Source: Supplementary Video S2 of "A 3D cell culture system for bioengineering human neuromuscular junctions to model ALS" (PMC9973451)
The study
The authors grow 3D human skeletal muscle tissue from primary myoblasts, with some fibroblasts, in a fibrinogen/Geltrex hydrogel held between Velcro anchors in dumbbell-shaped silicone dishes. Human iPSC-derived motoneurons are mixed in to make neuromuscular co-cultures.

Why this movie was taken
It belongs to the tests of motoneuron-muscle connections. Glutamate (500 µM), meant to stimulate the motoneurons, is applied directly to the dish. Methods describe transmitted-type greyscale imaging only in general terms: 10× objective, 30 frames per second, 37°C, 3 min recordings; this file is a short clip of 87 frames, with its real duration and the moment of glutamate addition not stated. No fluorescent marker is mentioned for it. iPSC line, myoblast batch and culture age are not given. Single panel; the coloured horizontal lines at right are added graphics, not explained in the paper. No scale is given.

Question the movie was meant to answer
Does the tissue move around the time of glutamate stimulation, and if so, when, in which direction and how far?

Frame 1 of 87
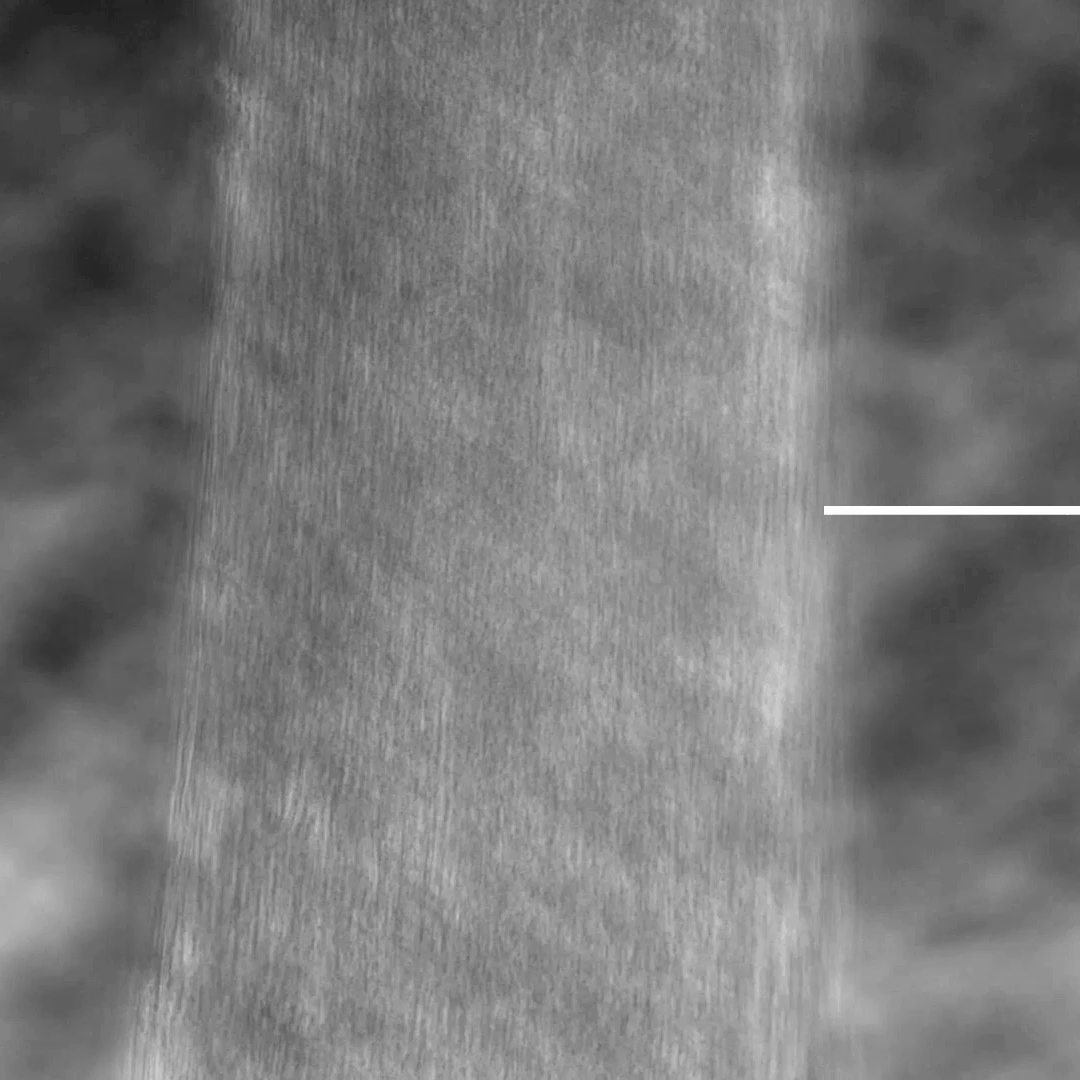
The tissue is a strip of engineered human skeletal muscle, in which myoblasts have fused into long multinucleated fibres within a fibrin-based gel, alongside some fibroblasts and iPSC-derived motoneurons. Cells pulling on a gel held at both ends normally compact it and align along the line of tension. The fine parallel grain running the length of the band fits this: the fibres lie side by side, so their forces should add up toward the anchors, which are out of view. The slight widening toward one end probably reflects the dumbbell shape of the mould.

Glutamate tests the neural route. It should open ionotropic receptors on motoneurons and make them fire; their terminals would release acetylcholine, which opens nicotinic receptors on the fibres, triggering calcium release from the sarcoplasmic reticulum and myosin-driven shortening. Human muscle fibres are not normally driven by glutamate directly, so a contraction time-locked to its addition would suggest working synapses, although spontaneous twitching and fluid disturbance need excluding.

Here the tissue is intact and elongated, which gives a starting position; the added line at its margin probably serves as a reference. One frame cannot show whether the fibres are at rest or whether glutamate is already present, and neurons and synapses cannot be distinguished without labels.

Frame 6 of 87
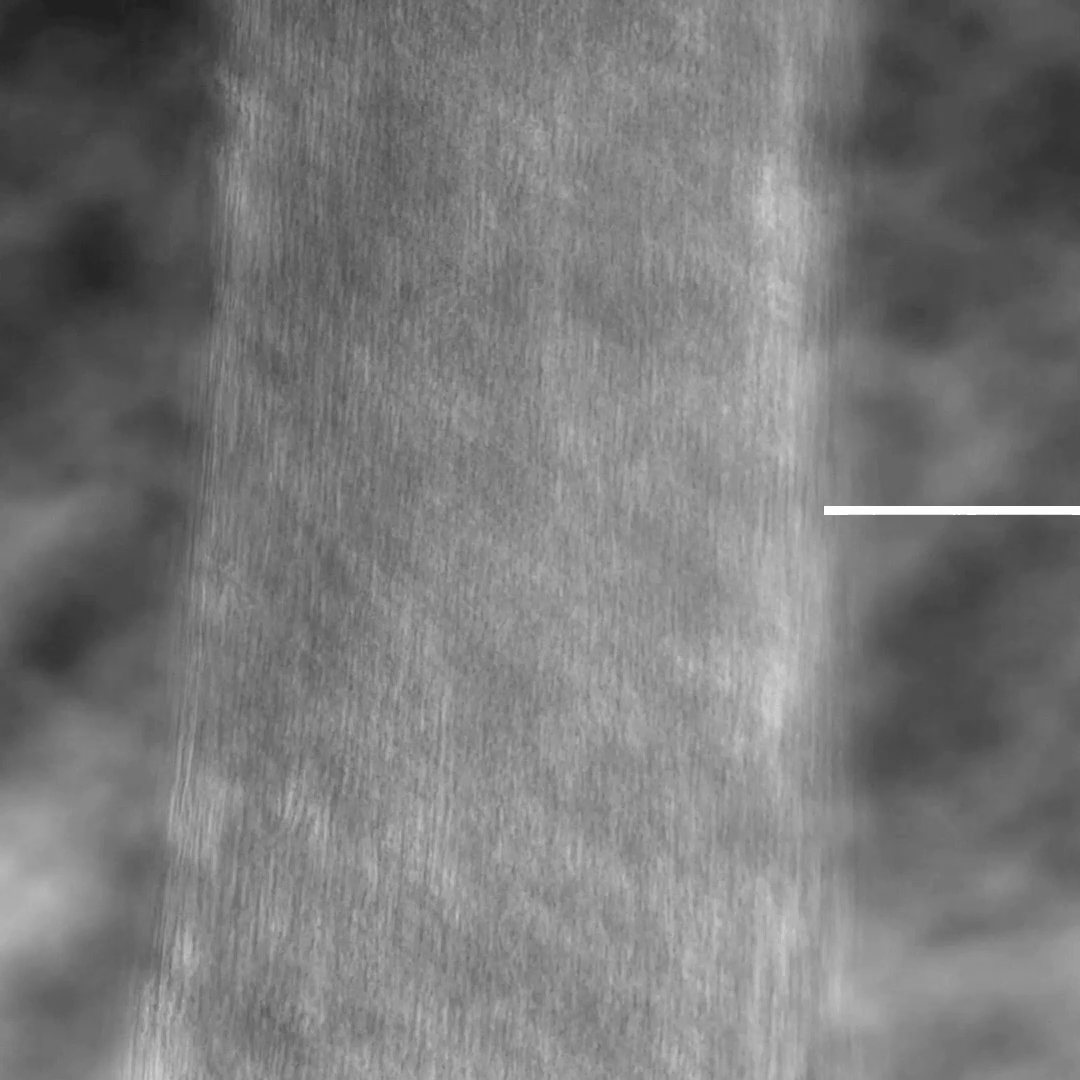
The muscle tissue holds still over these frames: its margins, bright patches and lengthwise grain keep their places, with no shortening along the fibre axis and no sideways shift. The fibres are therefore making no visible synchronous twitch. They are probably at rest, with calcium held in the sarcoplasmic reticulum and few myosin heads cycling on actin. Stillness alone does not prove relaxation, because a steady contraction between fixed anchors would also show no movement, and a few weakly active fibres could be masked by the stiffness of the gel and their neighbours.

If the clip keeps the stated 30 frames per second, this interval lasts only about 0.17 s. That is long enough to catch at least the rise of a typical twitch, but too short to rule out slow or infrequent spontaneous activity. It gives a brief steady baseline for judging later displacement, though not necessarily a pre-glutamate one, since the time of addition is unknown.

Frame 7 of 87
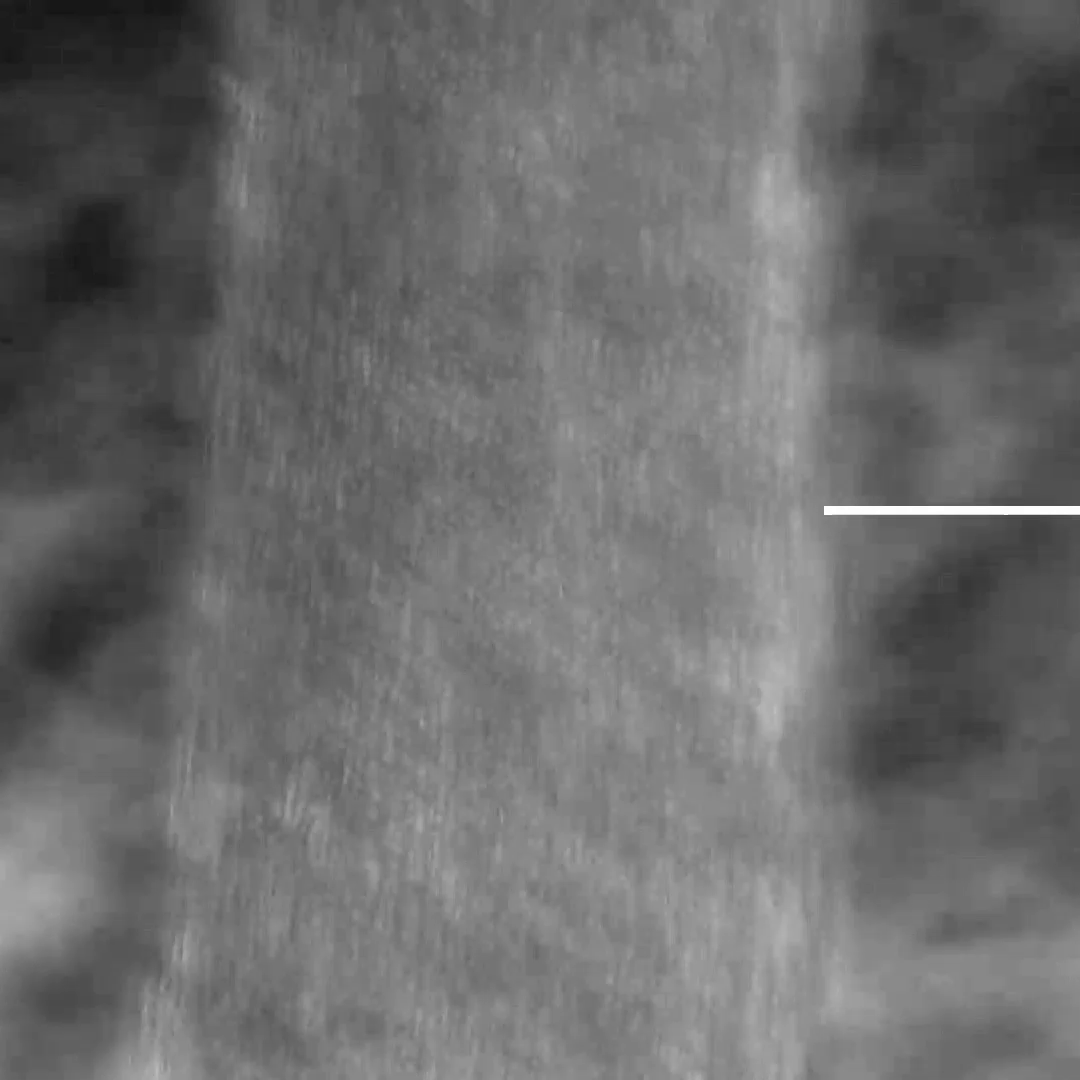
The muscle still shows no resolvable contraction. Both margins and the brighter patches along them keep their positions, and the band neither shortens lengthwise nor shifts sideways. The fine grain softens for this frame, which is most likely video encoding coping with a sudden brightness change rather than motion blur from a twitch: fibres shortening together would be expected to carry the patches and margins with them.

The dimming itself is about 10% over much of the tissue after six steady frames, and the surroundings lose a similar amount of light. So it does not come from the fibres. It could reflect a change in lighting, the dish being handled, or something crossing the light path, perhaps as glutamate is added, but the frame does not identify which.

At 30 frames per second this step lasts about 0.03 s, less than the rise of a typical human twitch. Motoneuron firing, or calcium release just beginning in the fibres, could therefore precede visible movement, but nothing here shows that either has started.

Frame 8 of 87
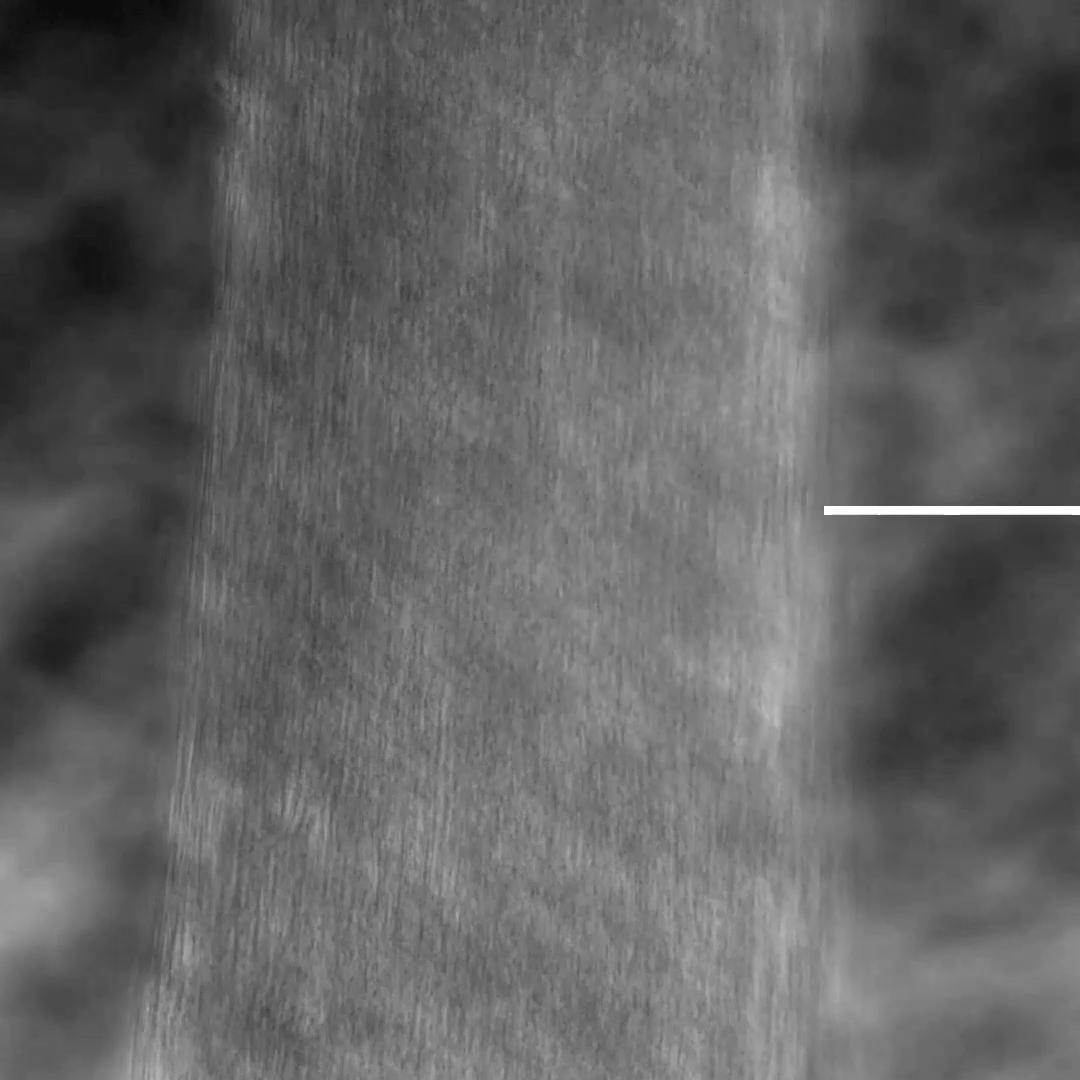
The muscle still makes no visible movement. Both margins and the brighter patches along them stay level with the reference line, so the fibres have neither shortened together nor pulled the band sideways. The lengthwise grain sharpens again across the whole tissue at once without any displacement, which supports reading its earlier loss as video encoding rather than a twitch.

The return of this grain, parallel to the margins, makes an aligned fibre array more convincing than the softened frame suggested, though single striations or fibre borders still cannot be identified.

At the stated frame rate, about 0.23 s has now passed since the start with no coordinated contraction. The fibres are probably still quiescent, either because glutamate has not yet reached the motoneurons or because any firing so far has not recruited enough fibres to move the gel; these frames cannot separate the two.

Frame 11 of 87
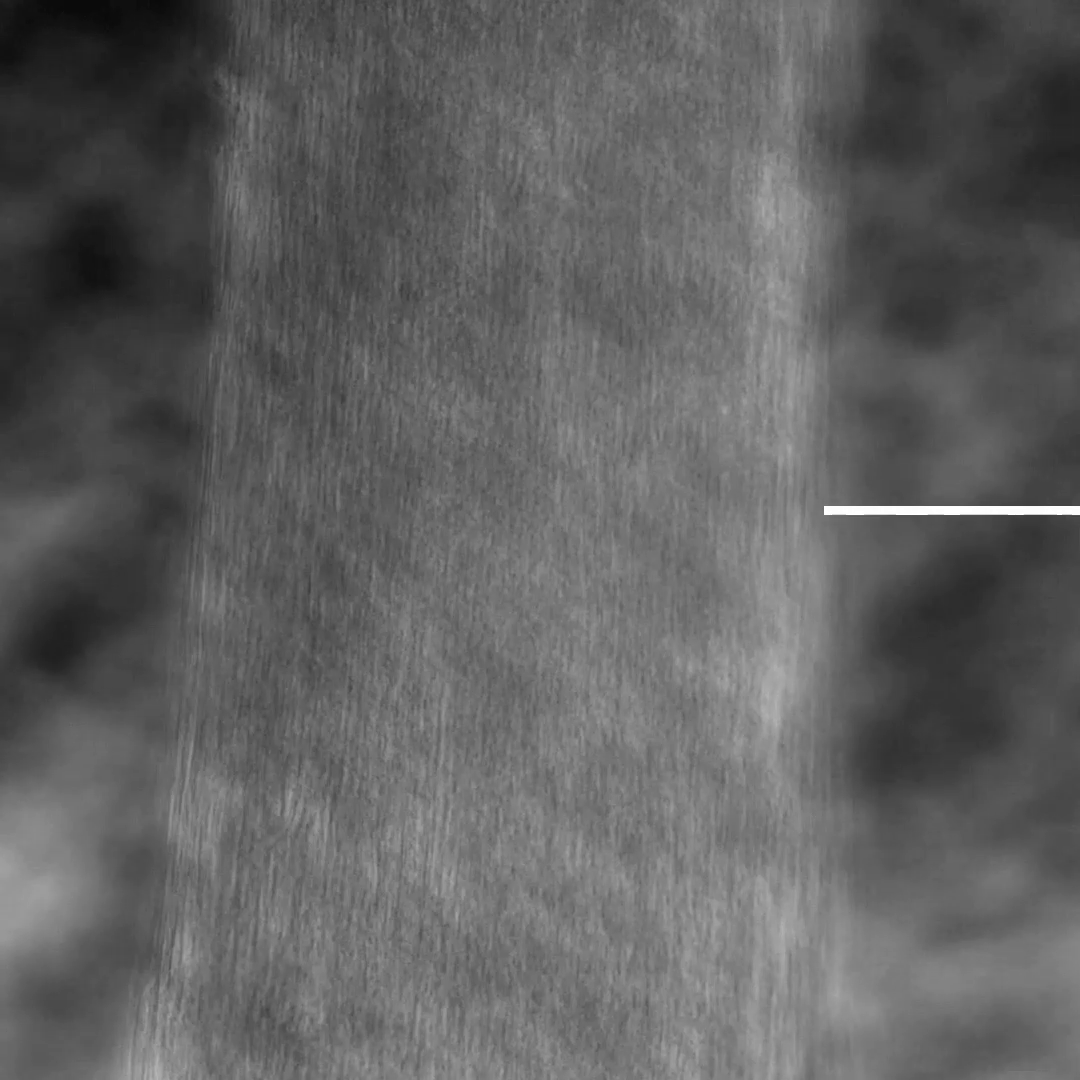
The muscle remains still over these frames: its margins, edge patches and lengthwise streaks hold their positions throughout, with only slight changes in brightness and fine texture that carry no displacement. About 0.33 s has now passed at the stated frame rate, longer than the usual rise of a human muscle twitch. A synchronous twitch starting early in the clip should therefore have shown by now, if it was strong enough to move this stretch of tissue.

The lack of any ripple also argues against low-rate rhythmic firing that pulls on many fibres together, because partly fused twitches would probably make the band tremble. Quiescence, with fibre calcium low, remains the simplest reading, although steady tension or weak scattered activity could still be hidden. The blurred surroundings stay put as well, so there is no sign that liquid addition is jolting the dish, and glutamate's arrival remains undated.

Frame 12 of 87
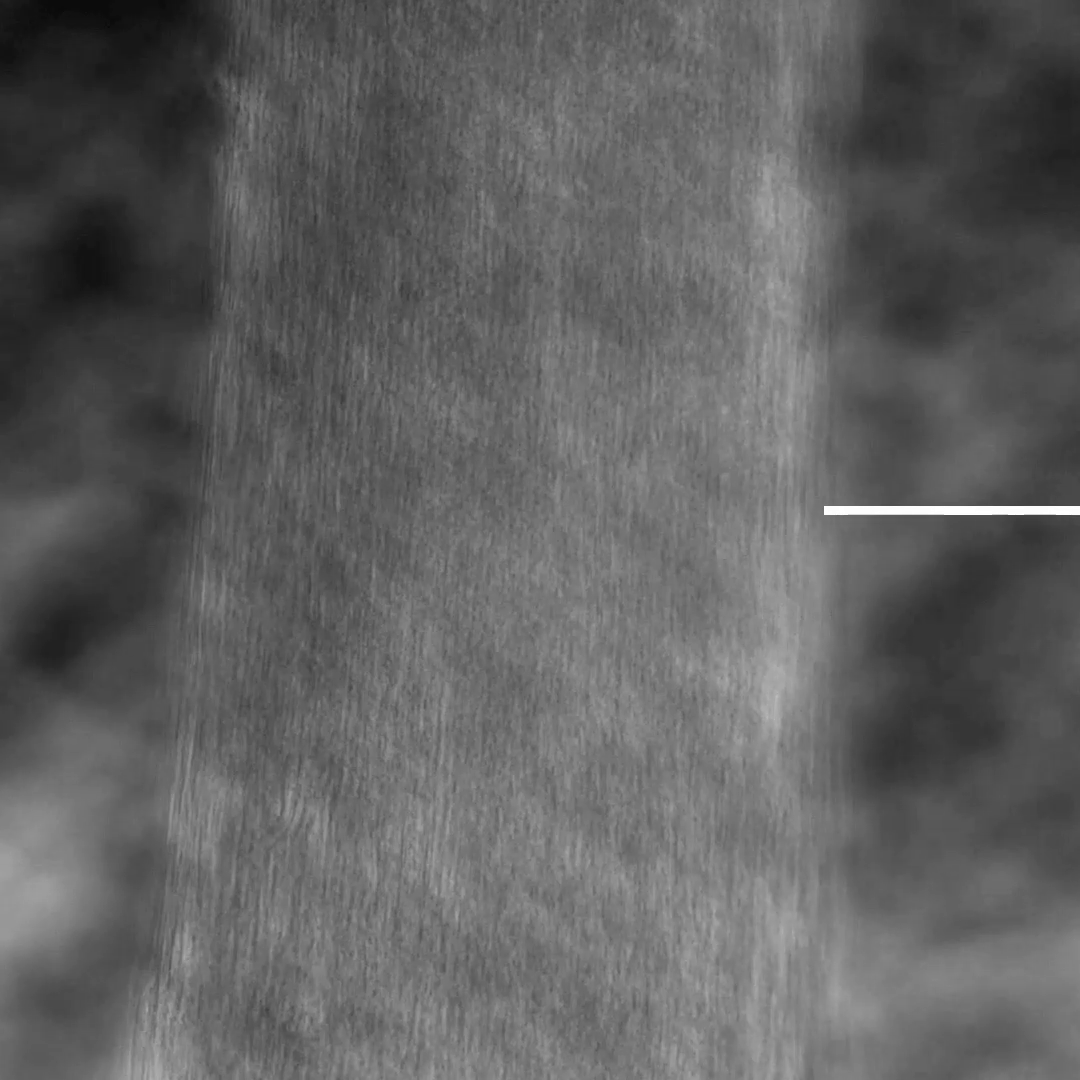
The muscle stays still across this single step: its margins, the bright patches along them and the lengthwise streaks keep their positions against the reference line. The fibres have therefore begun no coordinated shortening that is visible here. The fine grain and the blurred surroundings change slightly in texture, but nothing is carried along the fibre axis, so this is no more than frame-to-frame flicker.

At the stated frame rate the step adds only about 0.03 s, bringing the quiet period to roughly 0.37 s. Motoneuron firing, transmitter release and the first calcium rise could all fit within one such step before force moves the gel, so this frame cannot tell silent motoneurons from a response just starting. It mainly extends the steady baseline against which any later pull can be measured.

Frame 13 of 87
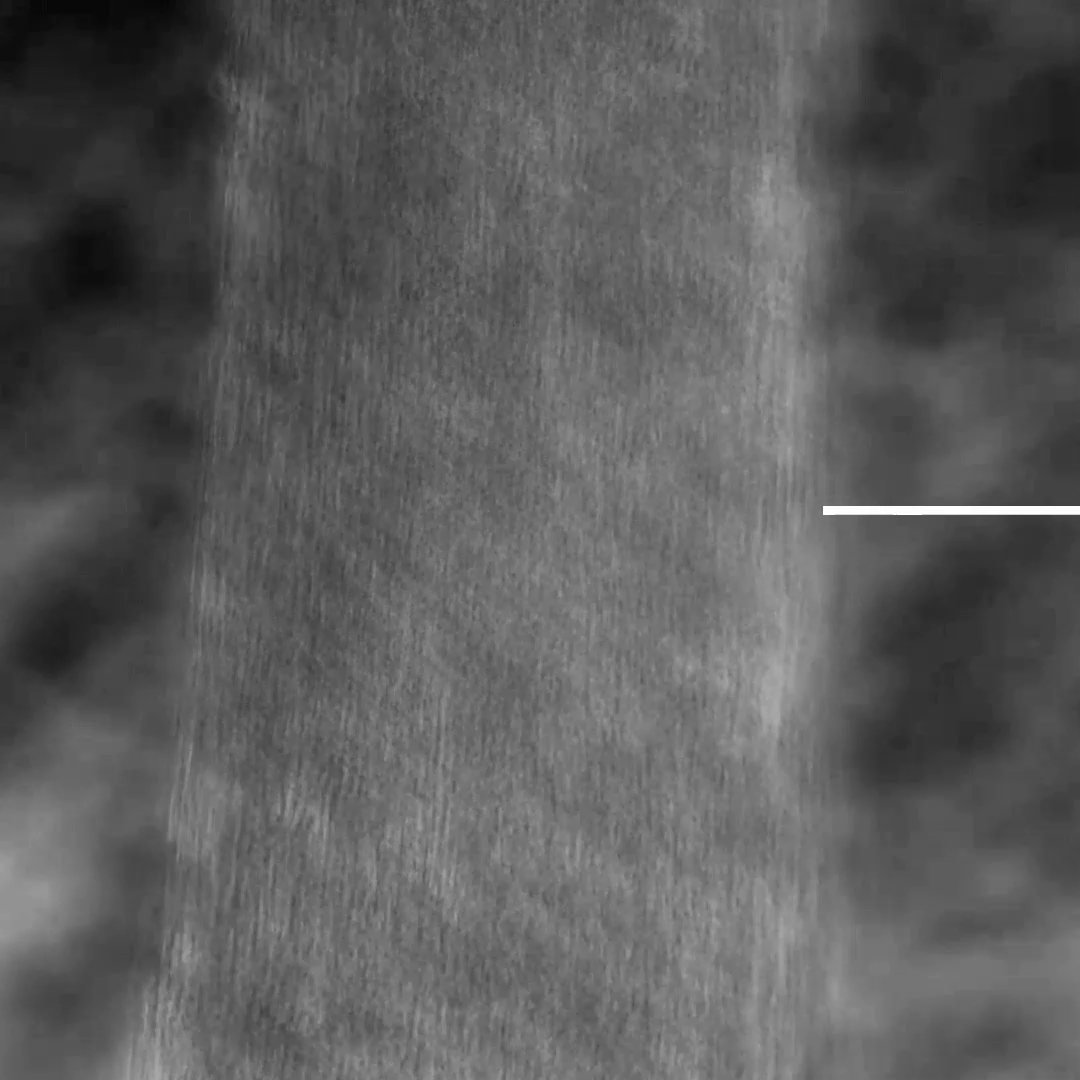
The muscle strip may be starting to narrow. The margin beside the added line eases inward by about 0.06% of the strip's width, the opposite margin moves less, and the line's tip takes its first step the same way. One step this small could still be encoding scatter, and the tissue has not shifted detectably along its axis, so no coordinated shortening is visible. The faintest outer lines fade as the image dims and softens, so they should not be used to measure the margin.

If the inward easing is real, tension may be beginning to redistribute across the gel before the strip slides along its length. A few fibres activated near one margin could do that, but so could settling of the gel or liquid moving around the dish. The clip has now run about 0.4 s at the stated frame rate. Nothing shows whether the motoneurons have fired, and subthreshold depolarisation would leave the band just as still.

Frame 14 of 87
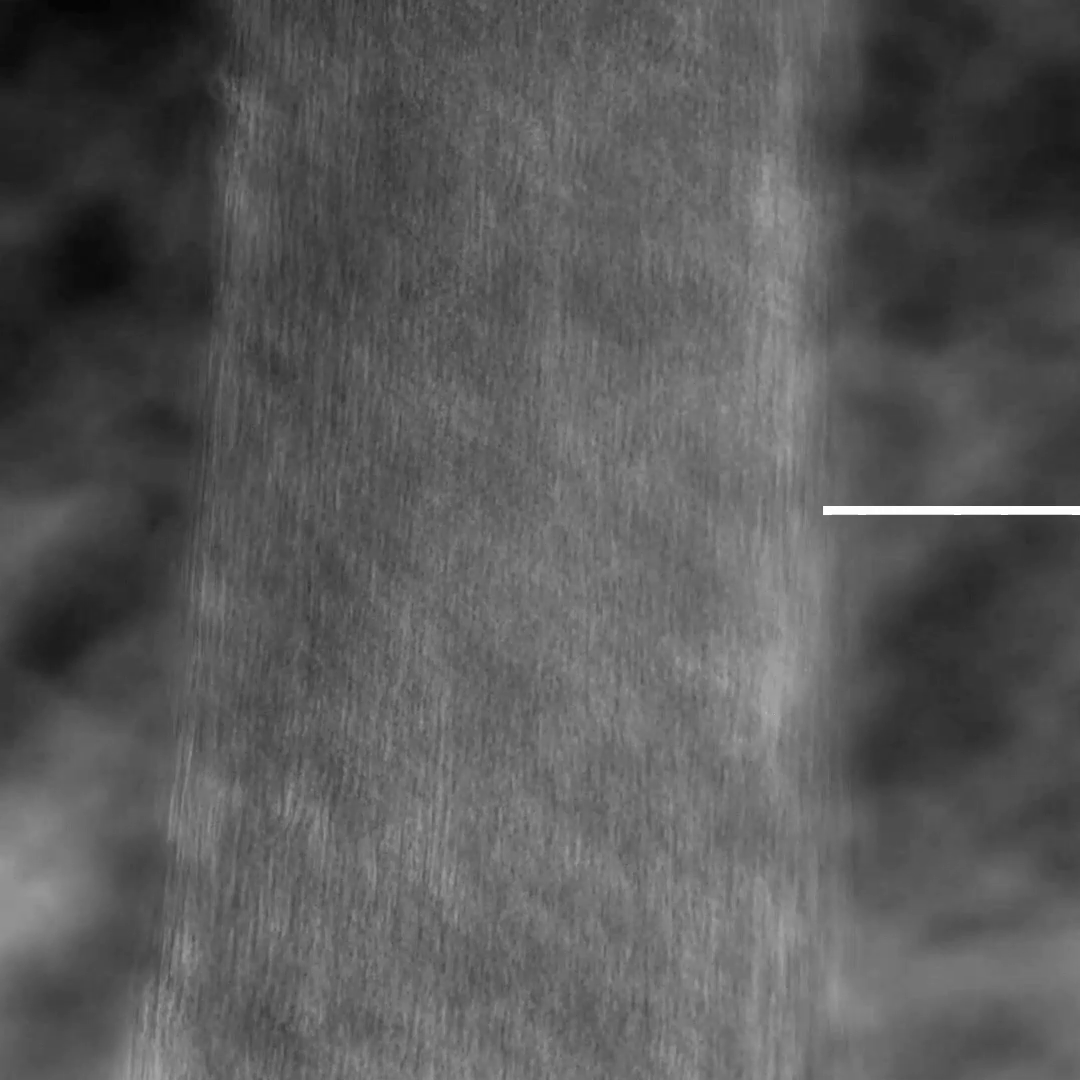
The muscle's margin beside the added line eases inward by another 0.05% or so of the strip's width while the opposite margin holds, so the strip is probably narrowing very slightly. The faint outermost lines that faded in the last frame return, which marks that fade as encoding loss, but the margin itself does not spring back. The movement is therefore not a brief pull and release.

A twitch would rise faster and then relax as calcium is pumped back into the sarcoplasmic reticulum. A small one-way change fits a slow build of tension, or passive yielding of the gel, better. The shift along the fibre axis is still too small to separate from scatter. Most fibres are probably still near rest at about 0.43 s at the stated rate, and nothing here dates the arrival of glutamate.

